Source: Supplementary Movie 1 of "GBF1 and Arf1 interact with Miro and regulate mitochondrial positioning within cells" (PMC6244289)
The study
The authors use cultured human cells to ask whether GBF1, an activator of the small G protein Arf1 best known for its role at the Golgi, also has a role in the mitochondrial network. They use drugs, mutant Arf1, siRNA, live imaging and electron tomography.

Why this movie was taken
It is the live-cell companion to experiments on fixed, drug-treated cells. RPE1 cells (human retinal pigment epithelial line) were loaded with MitoTracker Orange for 30 min; the single greyscale channel shows mitochondria. Brefeldin A (BFA, 10 µg/ml), which blocks Arf1 activation by GBF1 and the related BIG exchange factors, was added at time 0. One panel with several cells; nuclei, cell borders and Golgi are not labelled. One image every 30 s for 30 min (61 frames). No clock or scale bar is visible in the frames supplied. There is no untreated control in this file.

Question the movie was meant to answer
What, if anything, happens to the arrangement, shape and movement of mitochondria during the first 30 min in BFA, and when?

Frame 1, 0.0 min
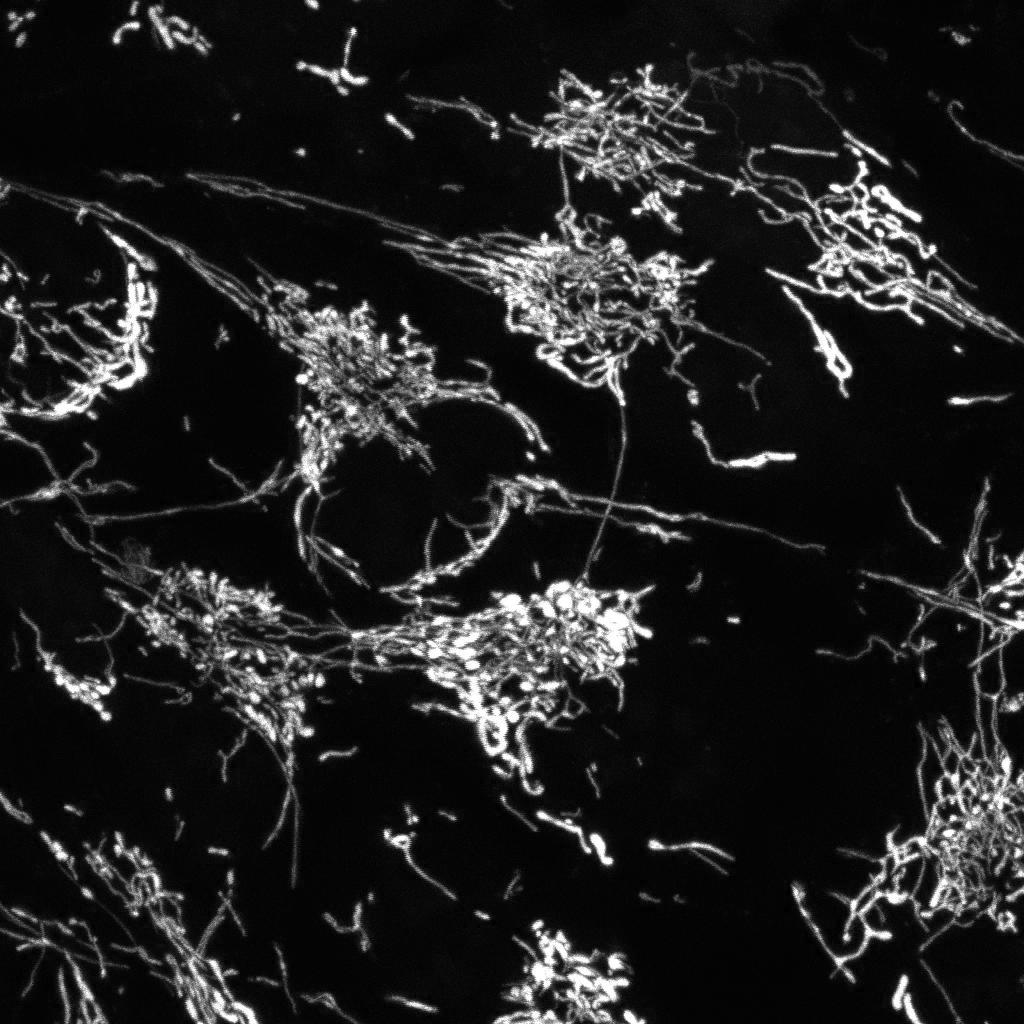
These RPE1 cells carry mitochondria as a tubular network that is constantly remodelled. In mammalian cells generally, kinesin and dynein, coupled through Miro and TRAK adaptors, pull mitochondria outward and inward along microtubules, while mitofusins and OPA1 fuse them and Drp1 divides them. GBF1 loads Arf1 with GTP, chiefly at the cis-Golgi; BFA traps Arf1-GDP on its exchange factor, so active Arf1 should fall within minutes. The experiment asks whether mitochondrial position, shape or movement depends on that activity. BFA also hits the BIGs, so a response alone would not single out GBF1.

With the drug only just added, this is effectively the baseline. MitoTracker Orange, whose uptake depends on membrane potential, fills the mitochondria, so they were probably energised when loaded. Most cells already keep a dense mass beside the nucleus, perhaps near the centrosome, and send long, thin tubules outward, presumably along microtubules. The round area that mitochondria curve around in the close-up is a nucleus: faint dye there picks out spots that look like nucleoli. The cells already differ: the mass below and another at the lower edge hold thick, rounded mitochondria, while most neighbours have slender tubules. Clustering and swelling therefore count as drug responses only if they increase from here; movement cannot yet be judged.

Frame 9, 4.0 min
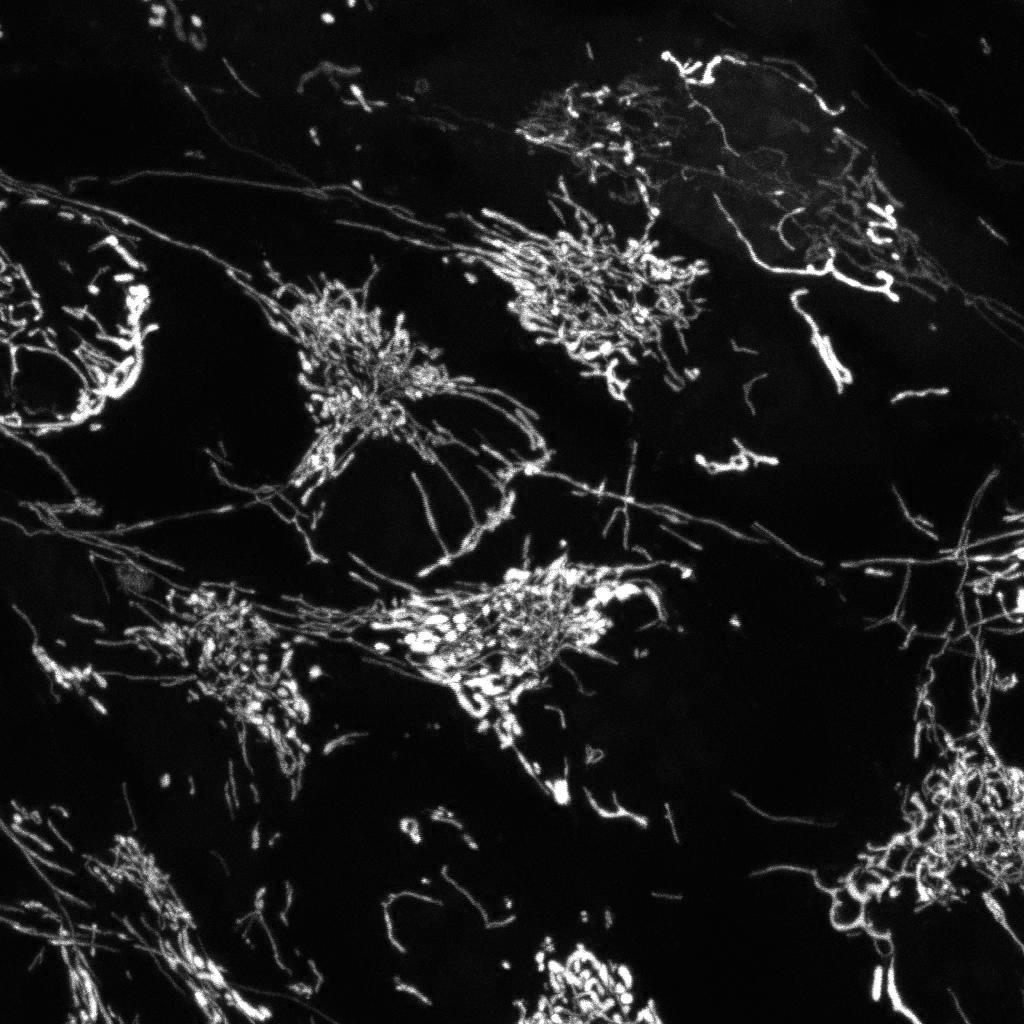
Four minutes into BFA, mitochondrial transport is running outward as well as inward and there is no general collapse. The swollen-mass cell shows it most directly: a thin, straight tubule grows out of its mass between 0.5 and 1.5 min, then stops and branches at its tip by 2 min, and a chain on another side reaches farther by 3.5 min before breaking. The long tubule dropping from the upper-middle cell draws back from the swollen mass by 0.5 min, then breaks from its own mass by 1.5 min, leaving a free segment. Fission and motor traffic could explain this. The swollen mitochondria were there at the start and have not clearly increased.

The sharpest change is in the upper-right cell. Mitochondria on one side of its nucleus dim from about 1 min. Those on the far side drop abruptly at 2 min, brighten again at 3 min and drop once more by 4 min. The haze in its cytoplasm and nucleus does the reverse, so dye is leaving and re-entering mitochondria rather than only bleaching, most likely as membrane potential falls and recovers. Neighbours do not follow, so light damage to a stressed cell is as plausible as BFA.

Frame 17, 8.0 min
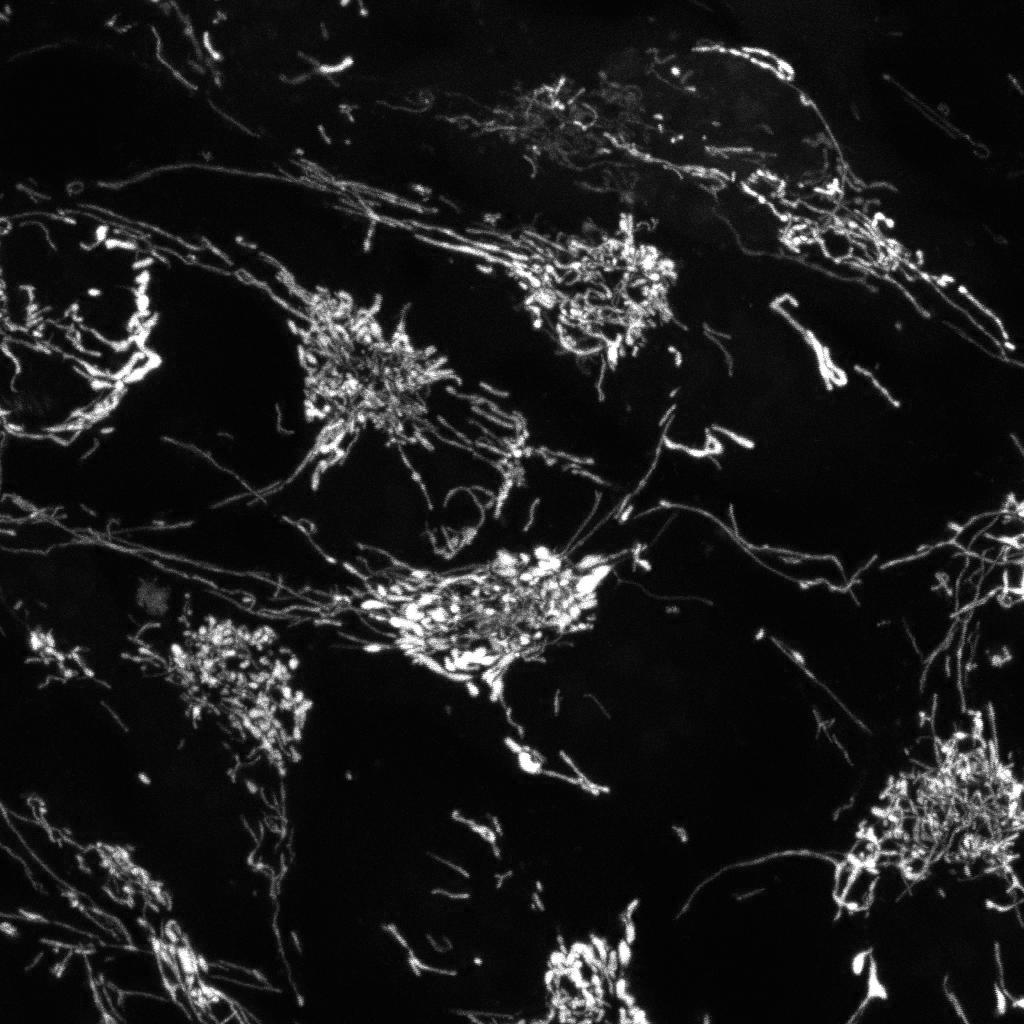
Mitochondria in a second cell now lose and regain MitoTracker in patches. In the upper-right cell, the far side brightens at 6-7 min, drops at 7.5 min and recovers again, while the other side stays dim; its haze falls whenever the network refills. In the central cell, the tubules lying over the nucleus and curving beside it fade at 5.5 min and recover by 7.5 min, without moving away. Connected mitochondria probably share a potential, so each patch depolarises and recovers as a unit. In other cells stained with a related dye, light alone triggers such flickers in local domains (PMC4244163); without a control here, BFA cannot be blamed.

Transport still runs both ways. A straight mitochondrion leaves the lower-right mass at about 5 min and glides away from it until 7 min, and thin tubules extend from near the swollen mass. The central cell's outward chain breaks by about 6.5-7 min, with its inner part shortening. The upper-middle mass looks slightly tighter, possibly early inward gathering, but long peripheral tubules persist and there is no general collapse or fragmentation.

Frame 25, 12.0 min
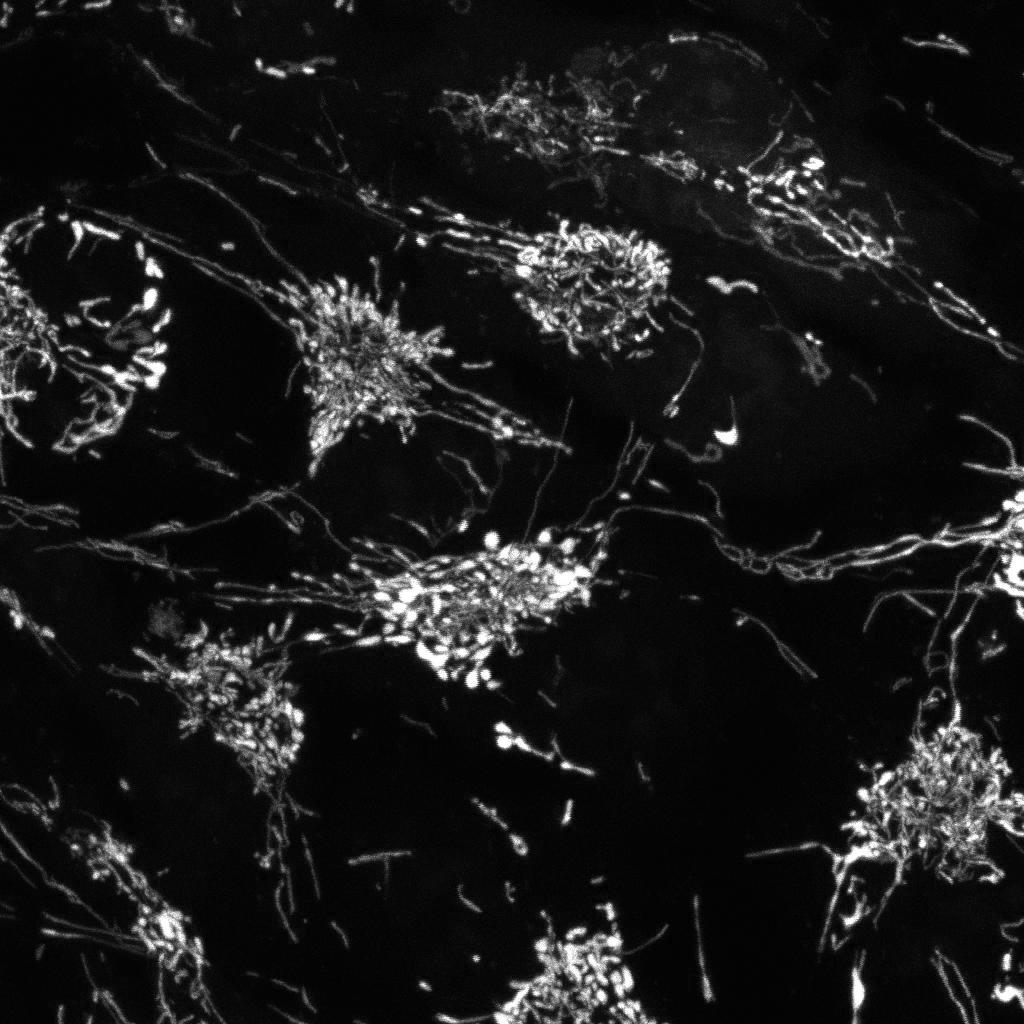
Mitochondria begin to gather inward in some cells while others still send tubules out. The upper-middle mass rounds up as its long outward tubules thin, break into beaded pieces and partly vanish by 11.5-12 min. The swollen-mass cell separates from the chain below it, and its mitochondria look somewhat rounder, though its leftward tracks remain, carrying more broken tubules.

Outward transport is plain. The lower-right mass pushes a long tubule well beyond its margin from 8 to 11 min; by 12 min it has split into a stump and a free segment, a likely fission. A thin, straight tubule lengthens away from the swollen mass between 11 and 12 min. In the central cell the tubules on the nucleus split at about 8.5-9 min, but the branched, curved piece survives, rejoins the cell's outward strand at 11 min by fusion or overlap, and then pales in place by 12 min.

Dye loss spreads to the upper-middle cell: a thick mitochondrion by its nucleus fades abruptly at 11.5 min as haze steps up in the same cell, so it probably depolarised. If BFA is acting, it has shifted a balance at most; cell retraction and light stress remain alternatives.

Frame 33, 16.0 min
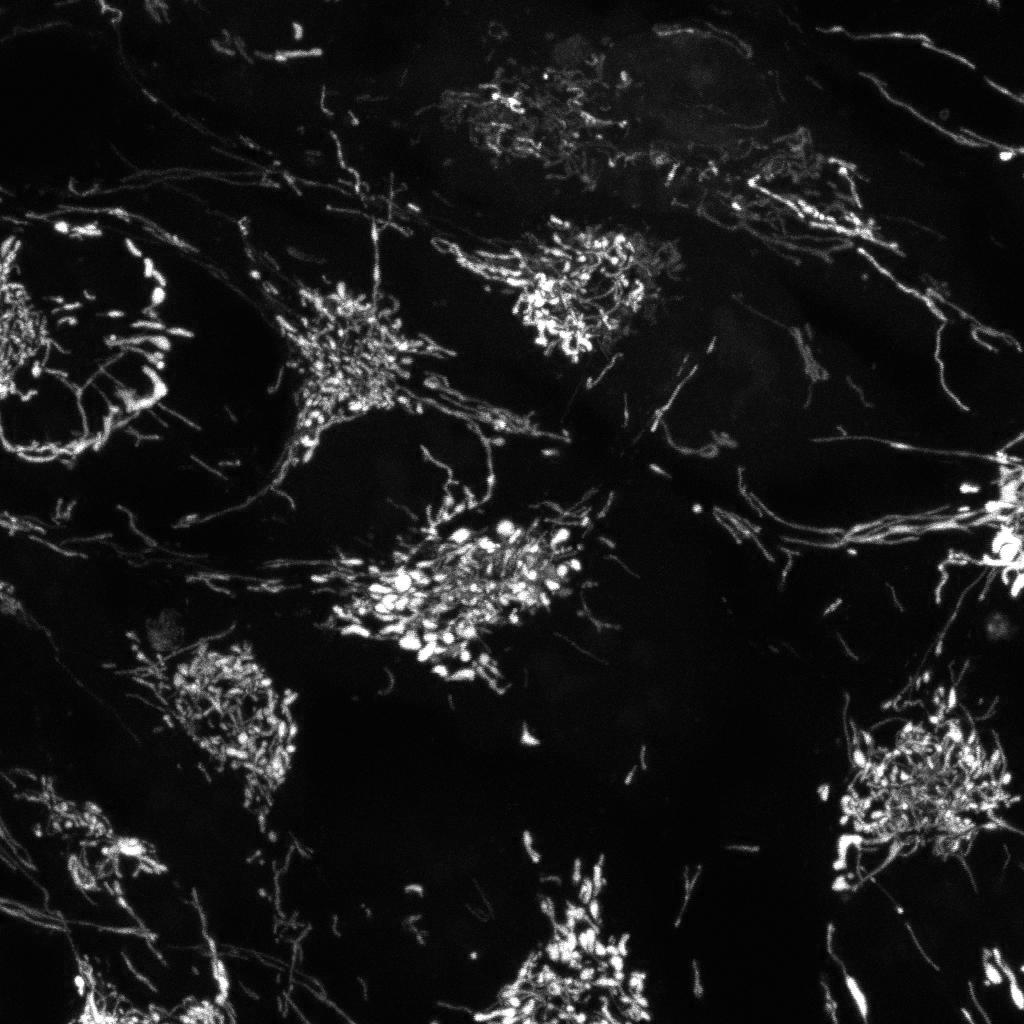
Inward gathering continues in some cells, but outward transport clearly persists. The lower-left mass rounds up and loses its bridge to the swollen-mass cell by about 14 min, then much of its trailing tail. The upper-middle mass keeps only short leftward tubules, the lower-right mass loses its long side tubule, and the far-right bundle has lost its thin link toward the swollen mass. That mass still holds many separate globules, consistent with fission or swelling.

The central cell extends a tubule upward at 15-16 min and a longer lower-left tail, and the straight tubule from near the swollen mass breaks at its base by 13.5 min, its free part moving farther out by 14.5 min. Microtubule tracks and outward motors therefore probably still work.

Other changes are flicker rather than movement. The central cell's branched strand brightens by 13 min with the same branches it had before it paled, while its upper rightward strands fade in place from 12.5 to 15 min and return by 15.5 min. The upper-right far side drops at about 12.5 min and only a few of its tubules brighten by 15.5 min. The upper-middle mass pales along one edge. Apparent loss or regrowth of tubules can thus be changing potential.

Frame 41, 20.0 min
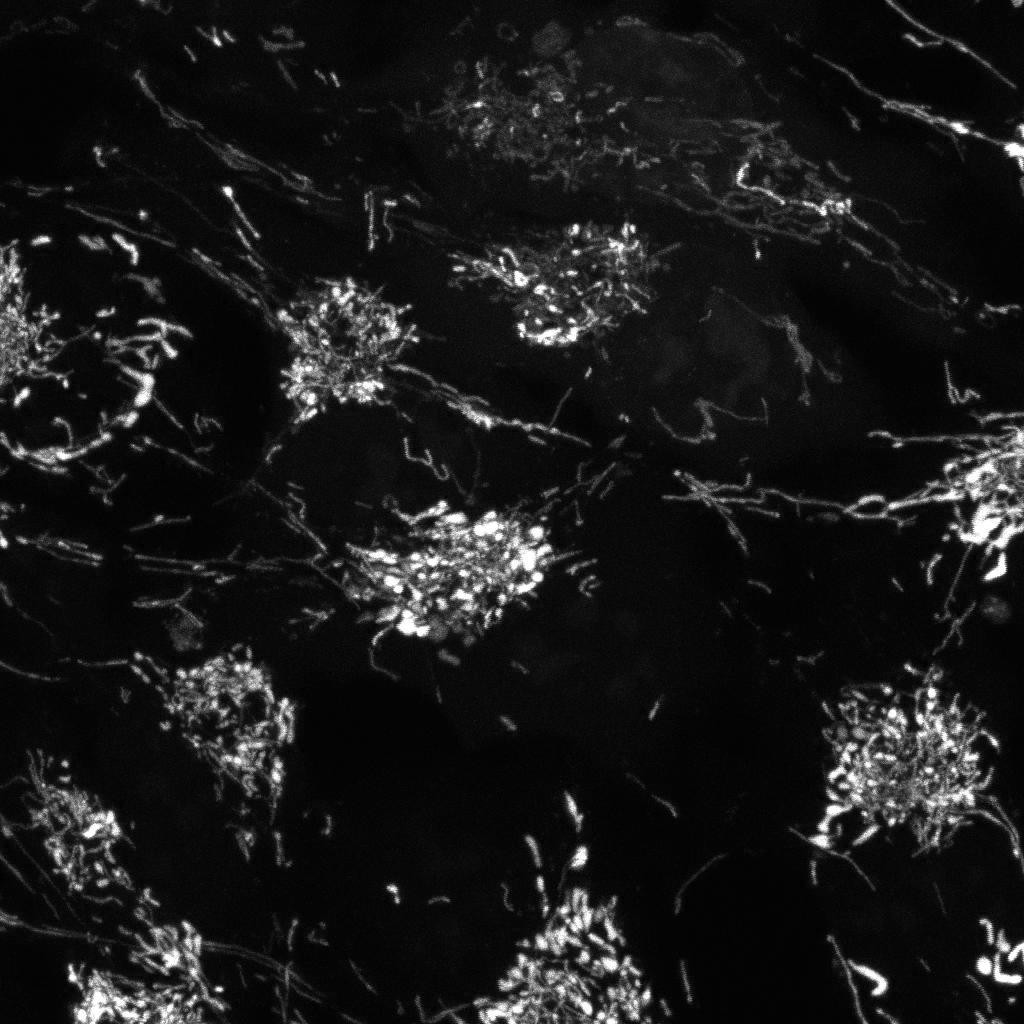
The upper-middle cell is now losing MitoTracker from its whole mass. The mass dims steadily from about 17 min, with a few bright mitochondria left by 20 min, as haze rises in its cytoplasm and nucleus; this probably reports depolarisation spreading through the network, as earlier in the upper-right cell, which stays dim and now holds small ring-shaped mitochondria.

The central cell's mitochondria gather into a rounder, tighter cluster. Its upward tubule is gone by 17.5 min, and the lower-left tail thins, then breaks into separate pieces by 20 min. Its branched strand drops out abruptly at 18 min but leaves a faint trace in place, while a detached piece beside it stays bright, which suggests lost membrane potential within one connected unit rather than retraction.

The lower-right mass rounds up. The already gapped ring around the leftmost cell's nucleus fades and refills in patches, so not every gap is a fission. Long tracks still carry mitochondria: the central cell keeps a rightward strand, and the far-right bundle regains its reach by about 18-19.5 min. Inward bias without a transport block therefore still fits best, while the dye loss keeps light stress a rival to BFA.

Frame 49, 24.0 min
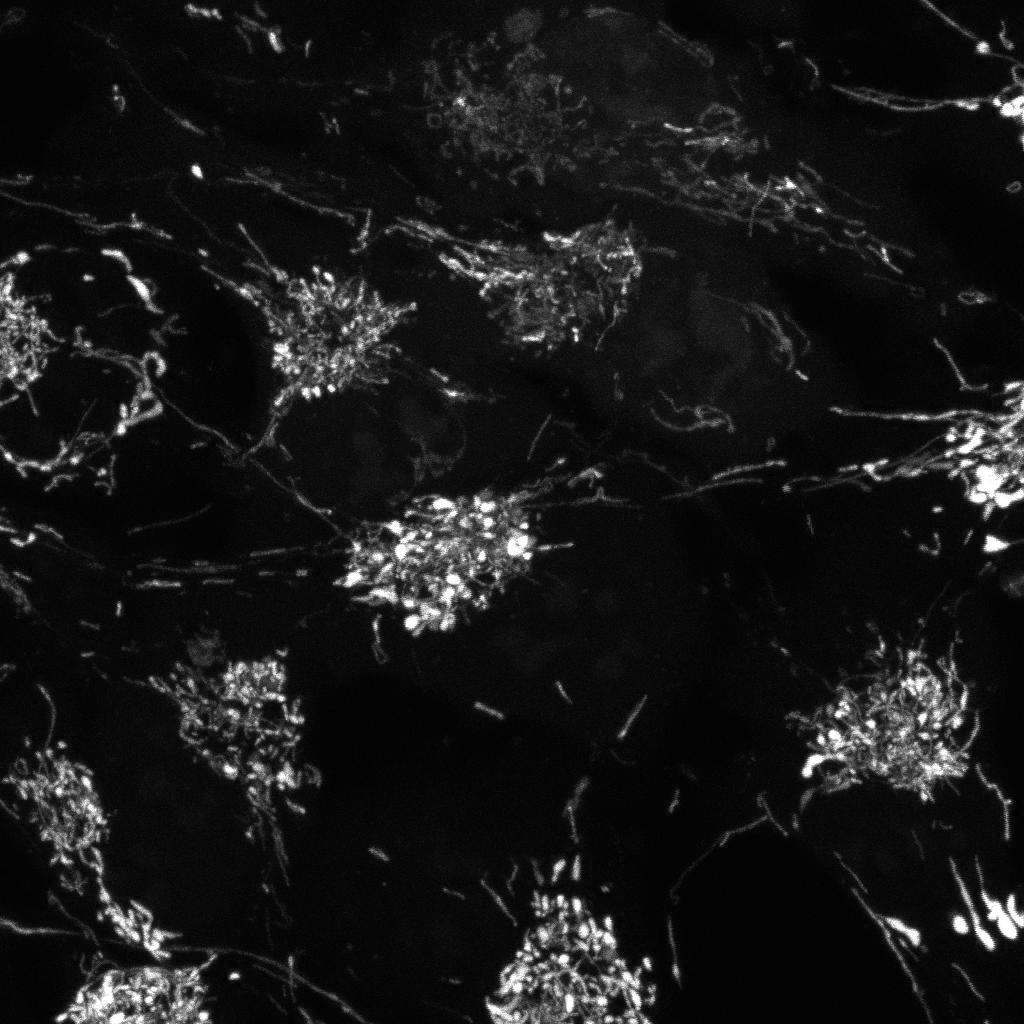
The inward bias is uneven and partly reversible: some mitochondrial networks keep gathering while others send tubules out again. The central cell loses most of its rightward strand, leaving a short free piece by 24 min, and the swollen-mass cell stays compact and globular. The upper-middle mass is dim apart from scattered bright mitochondria, yet bright tubules reach leftward from it by 23.5-24 min. Kinesin-driven transport probably still works after 20 min in BFA, although refilling of faint tubules could add to this.

The central cell's branched strand shows how far potential alone can mislead: it refills at 20.5 min in its former place, is bright at 21 min, then fades again by 22 min into thin, sagging threads that remain visible.

Below the lower-right mass, two separate tubules become one long strand by 24 min, suggesting continued fusion, though overlap could look the same. On the swollen-mass cell's leftward tracks, mitochondria lie as short, aligned pieces, consistent with fission. A strand below the central cell brightens again by 23.5 min. The upper-right cell's brightest tubule fades, and small ring-shaped mitochondria lie among its dim network, a form consistent with stress. BFA and light stress remain unseparated.

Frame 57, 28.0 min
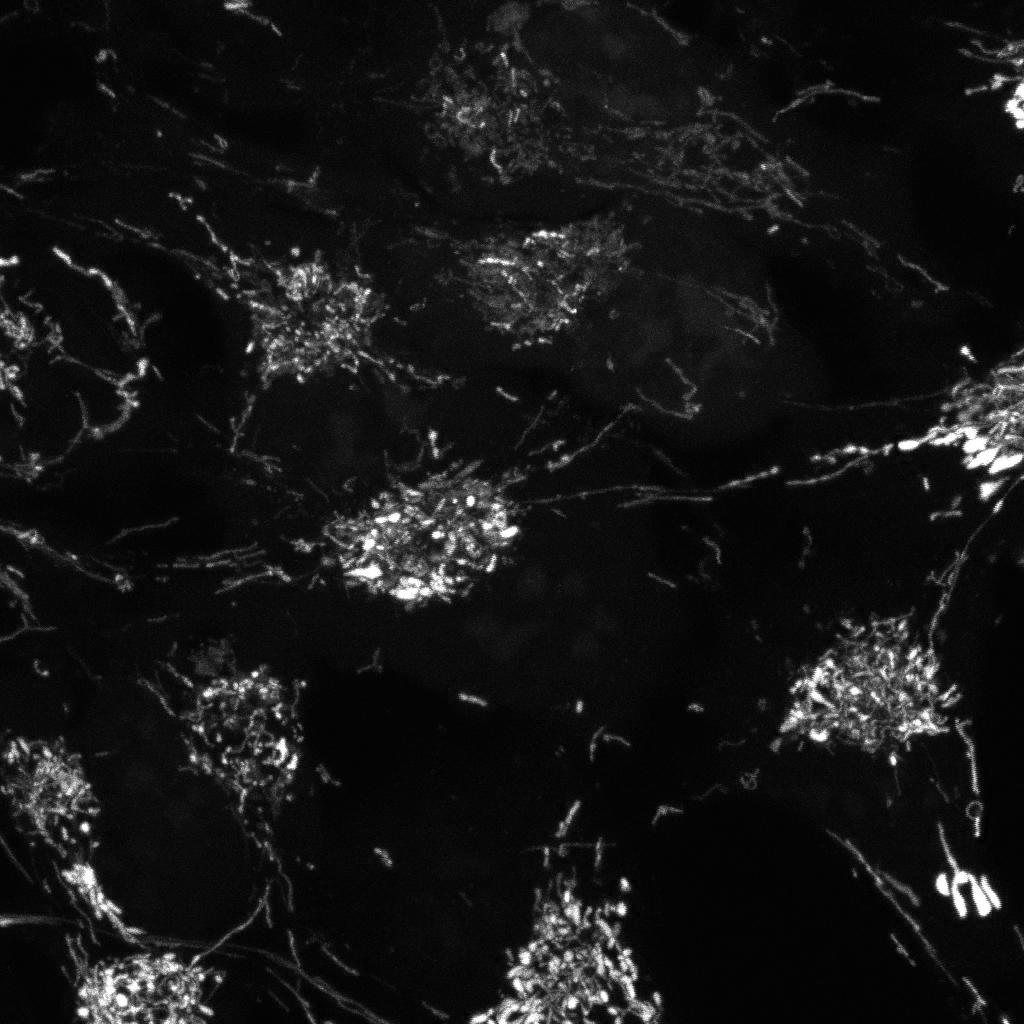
Mitochondria still travel and reorganise late in BFA, so Arf1-activator inhibition, if it causes the inward bias, leaves long-range transport working. The lower-right mass stays compact, yet strands lengthen between it and the far-right cell from about 25.5 min and form a branched bundle by 27.5 min. A tubule below it also lengthens and ends in a small ring by 28 min. The curved strand on its other side fades and breaks by 26 min, leaving short, curled pieces, probably through fission with some loss of potential. The thick mitochondria at its lower right converge at their inner ends, by fusion or overlap.

The upper-middle mass loses its leftward tubules again by about 26 min while dimming, so that outward recovery did not last, though fading may exaggerate this. The central cell extends rightward again. The swollen-mass cell's leftward tracks again carry long tubules by 26-28 min, so the short pieces there were not a lasting fragmentation. Its mass shows fewer large globules and more slender profiles by 28 min, arguing against steadily worsening swelling, although focus or fading could contribute.

